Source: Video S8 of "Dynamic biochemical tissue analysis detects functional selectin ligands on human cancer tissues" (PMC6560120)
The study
The authors perfuse 10 µm polystyrene microspheres coated with a selectin or an antibody ("probes") over fixed, deparaffinized human tissue sections in a parallel plate flow chamber at a set wall shear stress, and film how the probes behave at the tissue surface. Selectins are adhesion receptors whose bonds with their ligands depend on force.

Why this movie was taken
It is the high-speed recording used to track one probe's position and velocity. A microsphere coated with human P-selectin is filmed over a section of signet ring cell colon carcinoma from a 48-year-old patient, at 0.75 dyne/cm² according to the matching figure. Single panel, grey transmitted-light image with no fluorescent marker; the dark ring with a bright centre is the microsphere. 40x objective, captured at 175 frames per second. The file has many repeated frames (1919), so its playback timing is uncertain. No clock or scale bar is visible; the mean microsphere diameter of 10 µm gives an approximate scale.

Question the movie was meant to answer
How do the position and speed of a single P-selectin-coated probe change over time at the tissue surface under flow?

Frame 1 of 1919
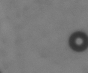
The system is an adhesive contest between flow and selectin bonds. Buffer drags a 10 µm bead coated with P-selectin across a fixed section of signet ring cell colon carcinoma. In the body, P-selectin on activated platelets and endothelium captures passing cells by binding sialylated, fucosylated glycans, often on mucin-type proteins. Signet ring cells are typically packed with mucin, so this tissue plausibly offers such ligands. Because the tissue is fixed, its cells cannot respond, and any change in motion must come from fluid forces, the surface and the making and breaking of bonds. In other work, P-selectin bonds form and break fast and can act as catch bonds, lasting longer as force rises before weakening. This lets a bead roll, as rear bonds release and new ones form ahead.

At 0.75 dyne/cm², an unbound bead close to the wall should travel at roughly 200–300 µm/s (my estimate, assuming water-like viscosity), crossing this roughly 40 µm field in a fraction of a second. Much slower or halting travel would point to adhesion.

For now one probe lies at the edge of the field over low-contrast, unstained tissue whose individual cells cannot be made out. A single frame cannot show whether it is free, rolling or arrested.

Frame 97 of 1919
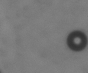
The tissue surface is holding the probe back against the flow. Over this interval the bead advances only about 1 µm, a tenth of its diameter, away from the field edge, while faint tissue marks stay put, so this is bead motion and not stage drift. If the roughly 24 distinct images here are consecutive captures, it moves at about 7 µm/s, or about 2 µm/s if every file frame counts. Either is tens of times slower than my estimate for an unbound bead, so the probe is neither free nor firmly arrested.

The creep is nearly continuous, with differences between steps close to what can be resolved. Probably several P-selectin bonds share the drag, with rear bonds releasing as new ones form ahead, as in rolling. Over so short a distance, a bead swinging on a stretching or bending tether, or nonspecific friction, could look similar, and the featureless bead does not reveal rotation.

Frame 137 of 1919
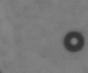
The bead's hold on the tissue gives way and is quickly regained, so the smooth creep becomes stop-and-go. Early in this interval the bead slips forward about 0.8 µm, slows to a crawl of roughly 0.5 µm over most of the rest, then quickens slightly at the end. It covers about 1.6 µm in all, averaging some four times faster than before, yet even the slip probably stays below my estimate for an unbound bead.

Probably a load-bearing rear bond, or a small cluster, broke, and the bead pivoted forward until other P-selectin bonds took up the drag. With few bonds, each rupture shows as a step. Total travel is now about 2.6 µm, more than a single short tether of about 0.1 µm would likely allow, which favours bond turnover; a long stretchable mucin strand or nonspecific sticking remains possible. A sideways drift of about 0.4 µm may reflect patchy ligand or uneven tissue.

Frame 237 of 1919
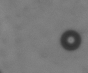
The bead repeats its hold-then-slip cycle, as expected if a small set of P-selectin bonds is being turned over. It creeps about 0.9 µm through most of the interval, at a pace close to the first creep, and nearly stalls before slipping roughly 0.6 µm forward at the end. Probably a bond at the rear held the drag through the near-stall and then failed, letting the bead pivot onto fresh contacts. Total travel is now about 4 µm, which makes one short tether still less likely; weak nonspecific friction is not excluded.

During the near-stall a joined pair of beads, slightly above the focal plane and in faster flow, passes close beside the probe and is almost out of the field one image later. The held bead shifts by no more than about 0.1 µm, so its bonds withstand that passage. A second, fainter out-of-focus object enters upstream just one image before the slip. A flow disturbance could therefore have helped to break the loaded bond, although the timing may be chance.

Sideways drift continues by about 0.6 µm, mostly during the creep. This could reflect off-centre bonds steering the bead, or flow slightly oblique to the field.

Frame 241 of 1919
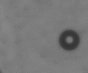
The P-selectin bead is still in its slip, with little holding it back: it advances a further 0.7 µm with no pause visible after the previous slip. The whole move falls within one image step. If images are consecutive captures, that is about 120 µm/s, roughly half my estimate for an unbound bead; if every file frame counts, it is at least 30 µm/s. The pause after the step is probably a repeated image, so recapture is not yet shown.

The combined slip is about 1.4 µm. A tether of about 0.1 µm on a 5 µm-radius bead should let it swing about 1 µm each side of its anchor, so one rear bond failing and the bead swinging over a newer one could produce this slip. A brief fully unbound moment is also possible.

Sideways movement is at most about 0.1 µm. If a weakly held bead follows the flow, this weakens the oblique-flow idea and favours off-centre bonds or uneven tissue steering the slower creep.

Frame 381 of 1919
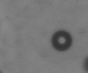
The tissue recaptures the probe after the slip, and bonding sets a stop-and-go pace with a clear hold inside it. The bead slows over another 1.1 µm, then moves less than 0.1 µm for about 0.05 s if distinct images are consecutive captures, or 0.2 s if every file frame counts. It then advances roughly 2 µm and slows again toward a near-stall. That advance averages about 30 µm/s, or 8 µm/s on the slower timing, well below my unbound estimate, but its fastest step reaches nearly 100 or 25 µm/s, so short slips are mixed with slower movement.

Probably few P-selectin bonds bear the drag at once, so the bead surges as rear bonds fail and slows as new ones load. It has now travelled about 8 µm, strongly favouring repeated bond turnover over one stretching strand, although nonspecific sticking remains possible. If it turns without slipping, that is about a quarter turn.

The bead wanders 0.3 to 0.4 µm to one side and back, for a net shift under 0.3 µm, which fits anchors on alternating sides of its centre better than steadily oblique flow. An out-of-focus object is already downstream of the probe in the image where the fastest step occurs, so its passage could have helped to break a loaded bond. Another bead enters upstream at the end without visible contact; the held bead does not lurch.

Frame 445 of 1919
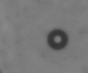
The bonds now hold the bead almost still, then give way together in the clearest hold-and-slip cycle so far. The bead moves only about 0.15 µm along the flow for most of the interval, then jumps roughly 1.8 µm at the end. The hold lasts about 0.08 s if distinct images are consecutive captures, or 0.3 s if every file frame counts. The slip averages about 160 µm/s on the faster timing, with one step near 220 µm/s, or about 40 and 55 µm/s on the slower.

By my estimate, drag is about 60 pN, and leverage on a tether of about 0.1 µm raises its load to several hundred pN; simulations of 10 µm selectin-coated spheres at similar shear give peak loads of about 250 to 430 pN on a single bond [PMC2787012]. Such loads should break one P-selectin bond quickly, so a small cluster probably shared the load until it failed in a cascade. The slip fits a swing over a new anchor. On the faster timing its peak step reaches my unbound estimate, so a brief free moment is a real alternative.

Early in the hold a joined pair of beads, only slightly above focus, sweeps past and leaves the field without moving the held bead, and nothing passes near the slip. The slip veers about 0.5 µm sideways, so sideways motion is not confined to creep, and uneven tissue or off-centre bonds could act here too.

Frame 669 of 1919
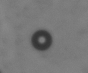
Bond turnover shifts into its fastest phase, then the tissue slows the bead again. The bead first covers about 2 µm in uneven steps: the tail of the last slip, a short near-stall, slow creep, a quick slip of about 0.9 µm and another slowdown. It then surges about 5 µm before falling back to a creep. If distinct images are consecutive captures, the surge averages about 65 µm/s with several single steps at 120 to 135 µm/s, and the creep afterwards is near 5 µm/s; on the slower timing each is a quarter of that.

The surge exceeds the roughly 2 µm swing I estimated for one tether, and its fast steps are separated by slower ones. It is therefore probably a chain of rupture-and-rebinding steps over sparser ligand, perhaps with moments of free motion. Its average remains well below my unbound estimate, so something still held the bead back.

One out-of-focus object enters upstream shortly before the surge, and another is leaving downstream as it begins. The bead veers about 0.9 µm toward the first object's side at the start, which argues against a shove, but a flow disturbance remains possible.

Total travel is now about 17 to 18 µm. If the bead rolls without slipping, it has turned just over halfway, bringing fresh P-selectin to the tissue.

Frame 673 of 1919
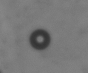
The latest slowdown was brief: the bonds holding the P-selectin bead let go again, and it slips another 0.85 µm or so along the flow. The whole move falls within one image step. That is about 150 µm/s if distinct images are consecutive captures, or about 37 µm/s if every file frame counts. Either is below my unbound estimate, though a mix of brief free motion and restraint within the step would look the same. No further movement follows, but the later image is probably a repeat, so recapture is not shown.

The distance is within the roughly 2 µm swing I estimated for one tether. One rear bond or small cluster probably failed, letting the bead pivot over a newer contact.

The bead also veers about 0.35 µm sideways while the tissue marks stay put. An earlier slip ran nearly straight, so an off-centre anchor or uneven tissue explains this better than steadily oblique flow.

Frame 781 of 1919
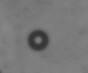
The tissue recaptures the bead, settling the question left open after the last slip: P-selectin contacts now take up the drag, and no further slip follows. The bead advances about 0.4 µm early on, then only another 0.4 µm over the remaining five-sixths of the interval. If distinct images are consecutive captures, that later creep is about 3 µm/s, or under 1 µm/s if every file frame counts. This hold lasts longer than the earlier near-still one, though it is leakier.

The deceleration probably marks a tether pulling taut, or extra bonds joining and sharing the load, perhaps over denser ligand. The total of about 0.85 µm fits within one tether's swing, so this stretch alone does not require bond turnover; slow stretching or nonspecific friction would look similar.

The bead also drifts about 0.4 µm sideways, nearly matching its forward creep. That suggests it is realigning around an off-centre anchor, although uneven tissue could also steer it.

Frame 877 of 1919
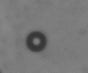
The tissue's hold on the bead fails once more, then tightens into its longest near-still stretch so far. Early on, the P-selectin bead slips about 0.7 µm along the flow and 0.5 µm sideways. It then creeps only about 0.2 µm along the flow and less than 0.1 µm sideways over the remaining five-sixths, about 0.12 s if distinct images are consecutive captures or 0.5 s if every file frame counts.

The slip fits within one tether's swing, so an off-centre bond or small cluster probably failed and the bead pivoted onto remaining or new contacts. Sideways drift then almost stops, as expected if these anchors now line up with the drag, though uneven tissue could also have steered it.

This hold leaks at about 1.6 µm/s on the faster timing, roughly half the rate of the one before, so more bonds probably share the load, perhaps over denser ligand. Nonspecific sticking would look similar. Out-of-focus objects, probably other beads, appear briefly downstream mid-hold and upstream near its end without dislodging the probe.

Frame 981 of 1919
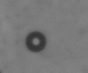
The tissue keeps its firm grip, so the bead's near-arrest continues with no slip. The P-selectin bead creeps only about 0.2 µm along the flow and 0.1 µm sideways, spread over the interval in steps too small to separate from measurement noise. If distinct images are consecutive captures, that is about 1.4 µm/s, or roughly 0.35 µm/s if every file frame counts. Together with the previous stretch, the hold has now lasted about 0.26 s or 1 s, respectively.

By my estimate of more than 100 pN on a short tether, one P-selectin bond would be unlikely to last this long. This supports load sharing by several bonds, where one can break and reform while its neighbours hold. The longer the bead rests, the more bonds could form at the same contact. The residual creep could be turnover within that cluster or slow stretching of mucin or other tissue material, and nonspecific sticking is still possible.

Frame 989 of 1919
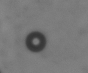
The bonds keep the P-selectin bead arrested while the flow keeps running, so this hold reflects adhesion and not a loss of drag. The bead shows no measurable movement, which extends the hold by only about 0.01 s, or 0.05 s if every file frame counts.

A broad, blurred object, probably one or more beads far out of focus, appears upstream in one image and is gone by the next sampled one. If it crossed the field along the flow, it moved at 7 mm/s or more, or at least 1.7 mm/s on the slower timing. Either is far above my near-wall estimate for an unbound bead, placing it tens of micrometres above the tissue (my guess from the shear rate).

The held bead does not lurch, so the current bonds withstand any disturbance from it. This weakens, but does not exclude, a passing object as the trigger for the earlier surge. Nonspecific sticking could hold equally well.

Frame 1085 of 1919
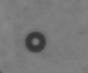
The tissue still holds the P-selectin bead close to arrest, so flow has not yet broken the cluster that probably anchors it. The bead creeps only about 0.2 µm along the flow and 0.1 µm sideways, with no slip. The hold now totals about 0.4 s if distinct images are consecutive captures, or about 1.6 s if every file frame counts, by far the longest so far.

The creep, about 1.5 or 0.4 µm/s respectively, is no slower than earlier in the hold, although the steps are near measurement noise. A tether simply pulling taut should slow toward a stop, so steady creep slightly favours bonds breaking and reforming within the cluster, or mucin or other tissue material yielding slowly. Nonspecific sticking could also give this.

A faint, blurred object, probably an out-of-focus bead, appears briefly at the upstream edge and the probe does not lurch, again showing that the current contacts tolerate passing traffic.

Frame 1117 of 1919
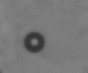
The bonds holding the P-selectin bead finally begin to yield, ending its longest hold after about 0.44 s if distinct images are consecutive captures, or about 1.8 s if every file frame counts. The bead creeps only about 0.1 to 0.2 µm through most of the interval, then slips roughly 0.4 µm, mostly along the flow, in the last sampled step. That averages at least 14 µm/s on the slower timing and several times more on the faster, both below my unbound estimate.

The slip is well under one tether's estimated swing, so probably part of the cluster ruptured and the bead shifted onto the remaining bonds. It may equally be the start of a longer slip, since recapture is not yet shown. Abrupt failure after such slow creep suits discrete rupture better than smooth yielding of mucin, but nonspecific contacts could also break suddenly.

A blurred object, probably an out-of-focus bead, passes early without moving the probe and is gone well before the slip, making it an unlikely trigger.

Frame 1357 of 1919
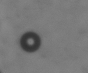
The remaining bonds recapture the bead for a further hold, then lose it, and the P-selectin bead goes through small slips and creep before slowing again. The slip at the end of the last interval stayed partial: the bead settles over about 0.1 µm, then moves only another 0.1 µm during a hold of about 0.14 s if distinct images are consecutive captures, or 0.6 s if every file frame counts. Part of the cluster probably survived or quickly reformed.

The hold ends with a slip of roughly 0.5 µm over two or three images, fastest at about 50 µm/s, or 13 µm/s on the slower timing. The bead then creeps about 0.7 µm at near 10 or 2.6 µm/s, pauses briefly, makes one step of about 0.2 µm and is nearly still at the end.

Travel since the cluster began yielding is about 2.3 µm, slightly beyond my estimated tether swing, so fresh contacts ahead have probably taken over. Release after so long a hold argues against irreversible sticking, though weak nonspecific adhesion could behave similarly. Sideways movement is only about 0.2 µm. Total travel is roughly 23 µm, about three-quarters of a turn if the bead rolls without slipping.

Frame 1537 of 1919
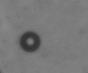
The tissue has recaptured the P-selectin bead, and a second long hold replaces the creep. The bead advances only about 0.15 µm along the flow and 0.1 µm sideways, in steps near measurement noise and with no slip. The hold has so far lasted about 0.26 s if distinct images are consecutive captures, or about 1 s if every file frame counts. It is second only to the hold that ended before the last run of creep, and is tighter: residual creep is about 0.6 or 0.15 µm/s, less than half as fast.

The run of about 2 µm probably carried the bead to a patch where several bonds again share the drag. Two long holds, separated by release, suggest uneven ligand across the tissue, though chance clustering of bonds could give the same result. Tighter holding with less creep may mean more bonds or a stiffer anchor. Nonspecific sticking would look alike until the bead releases.

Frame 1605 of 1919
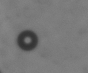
The bonds of the second long hold loosen, and the P-selectin bead moves forward again without breaking away. The hold ends abruptly, with a step of about 0.15 µm along the flow and 0.2 µm sideways, followed by slow creep. The bead then advances about 0.75 µm in a faster burst, first swinging slightly one way and then about 0.5 µm the other, before slowing again. The average is about 12 µm/s if distinct images are consecutive captures, or 3 µm/s if every file frame counts, far below my unbound estimate.

Probably the cluster lost bonds a few at a time, loading the survivors, and the bead pivoted first over one off-centre anchor and then over another. The full 1.2 µm still fits within one tether's estimated swing, so fresh bonds ahead are not required. This release again argues against irreversible sticking.

Several out-of-focus beads pass during this interval. A strongly blurred one, well above the tissue, lies upstream in the very image where the hold gives way, so a flow disturbance cannot be excluded as a trigger, though most such passages elsewhere leave the bead in place. Near the end a bead pair, only slightly above focus, passes close beside the probe without a lurch, so the new contacts are already bearing load.

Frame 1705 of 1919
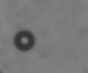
The P-selectin bead has gone back to creeping as bonds turn over, and loosening of the second long hold has become sustained forward travel. The bead advances about 0.7 µm over the first two-thirds of the interval, then two steps of about 0.4 µm. That is about 7, then 17 µm/s if distinct images are consecutive captures, or a quarter of each if every file frame counts. Both are well below my unbound estimate.

Travel since the hold loosened is now about 2.7 µm, beyond one tether's estimated swing, so fresh bonds ahead have probably taken over.

During the faster phase the bead swings about 0.65 µm sideways, then returns about half that, while tissue marks stay put. By my estimate, thermal jitter is far too small to do this. An off-centre bond probably failed and the bead pivoted one way, then back as another anchor took the load. Uneven tissue or a brief flow disturbance is also possible.

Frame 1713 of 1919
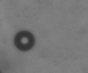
The P-selectin bead's bonds check the recent creep, at least briefly. Its position stays within the roughly 0.1 µm I can resolve, whereas the last pace would have carried it about 0.2 µm. The interval spans only about 0.01 s if distinct images are consecutive captures, or 0.05 s if every file frame counts, so this may be just a pause between ruptures. Probably the anchor that took the load after the sideways swing still bears the drag, but nonspecific contact could do the same.

A large, blurred object, probably an out-of-focus bead, appears toward the downstream edge in the last image without making the probe lurch. As it is not seen until after the swing, it is an unlikely cause.

A dark edge at the downstream corner stays put, as it has since the first image while this probe advanced about 26 µm. It is therefore probably a fixed tissue feature, although a firmly stuck bead mostly outside the field is possible.

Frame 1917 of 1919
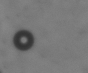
The P-selectin bead ends the movie in a third long hold, so the pause just before was a real recapture. It stays put for about two-fifths of the interval, then creeps roughly 0.35 µm along the flow and 0.25 µm sideways without slipping. The hold lasts about 0.3 s so far if distinct images are consecutive captures, or 1.2 s if every file frame counts. Probably several bonds again share the drag, and late turnover or yielding mucin lets the bead settle around an off-centre anchor; nonspecific sticking could look similar.

Near the end a cluster of beads, slightly above focus, sweeps past so closely that its image overlaps the probe. One image later the cluster is gone and the probe has kept its place to within about 0.1 µm, so these contacts withstand even a near passage.

Overall, the probe travels about 26 to 27 µm, averaging near 10 or 2.4 µm/s, only a few percent of my unbound estimate or less. Repeated holds, creep and slips fit rolling on few, unevenly distributed bonds, but without a control bead the movie cannot prove P-selectin specificity or show rotation.

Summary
P-selectin on the bead probably binds glycans, perhaps on mucin, in the fixed carcinoma while flow pulls the bead forward. Rear bonds break and new ones form ahead, so their turnover sets the pace; the fixed cells cannot respond. Times below assume consecutive distinct captures at 175 per second; if every file frame counts, multiply them by four.

The bead creeps from the start, then alternates holds with slips, covering about 8 µm by 0.54 s (frame 381). After a clear hold and 1.8 µm slip (frame 445, 0.64 s), it surges about 5 µm before frame 669 (0.96 s). From about 1.1 s, bonds hold it nearly still for about 0.44 s. They yield by frame 1117 (1.6 s); a further hold of about 0.14 s follows, then small slips and creep. A second long hold spans 1.92–2.2 s, then loosens into renewed travel. A third lasts from about 2.45 s to the end at 2.74 s. Several bonds probably share the load during holds.

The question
The movie answers partly. It clearly shows position: the bead advances about 26 µm along the flow while wandering within a band about 1.6 µm wide. Speed is irregular: about 0.5–1.6 µm/s in holds (frames 877–1085, 1357–1537, 1713–1917), roughly 5–17 µm/s in creep, and over 100 µm/s in brief slips (237–241, 669–673), peaking near 220 µm/s at frame 445. The mean is about 10 µm/s, or 2.4 µm/s on the slower timing, only a few percent of my unbound estimate or less. Repeated images leave absolute speeds unsettled. Passing beads only slightly out of focus cross about 35 µm in one image step; at the stated shear that would place them about 80 µm above the tissue on the faster timing but about 20 µm on the slower. This tentatively favours the slower timing, unless shear was higher than stated.

This movie has no control and shows no rotation. Companion low-magnification movies of the same patient's tissue support selectin adhesion in general: control beads are several times fewer, and most P-selectin beads leave in the movie that matches the description of adding the calcium chelator EDTA. The two legend lists disagree on which file is which, so I matched them by behaviour.

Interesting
1. The bead slows about fourfold midway: about 20 µm of travel comes before frame 877, and only 6 µm after. This could mean denser ligand downstream, or bonds accumulating during rests. The slowing is clear; its cause is uncertain. Track many beads over the same spot, then stain it for P-selectin ligand and mucin.

2. Near frame 1705 the bead swings about 0.65 µm sideways, then returns roughly half that, and a smaller swing precedes it. Off-centre anchors could steer it as they take turns bearing load. I am moderately confident, as uneven tissue or disturbed flow could do this. Passing beads coincide with some slips (frames 329, 569, 1541) but not with the largest (441–445), and overall the link is no stronger than chance could give. Compare with smooth ligand-coated surfaces, and map tissue height by atomic force microscopy.

3. The long hold creeps slowly and then partly fails in an abrupt step, lasting longer than I would expect of one loaded bond. This suggests a cluster whose bonds break and reform until part of it collapses; simulations of P-selectin beads likewise needed load-sharing clusters to match measured pauses [PMC2787012]. I am moderately confident of load sharing, less so of specificity for this bead. Vary P-selectin density and shear at this magnification, and repeat the tracking with EDTA, blocking antibody, sialidase and control beads.

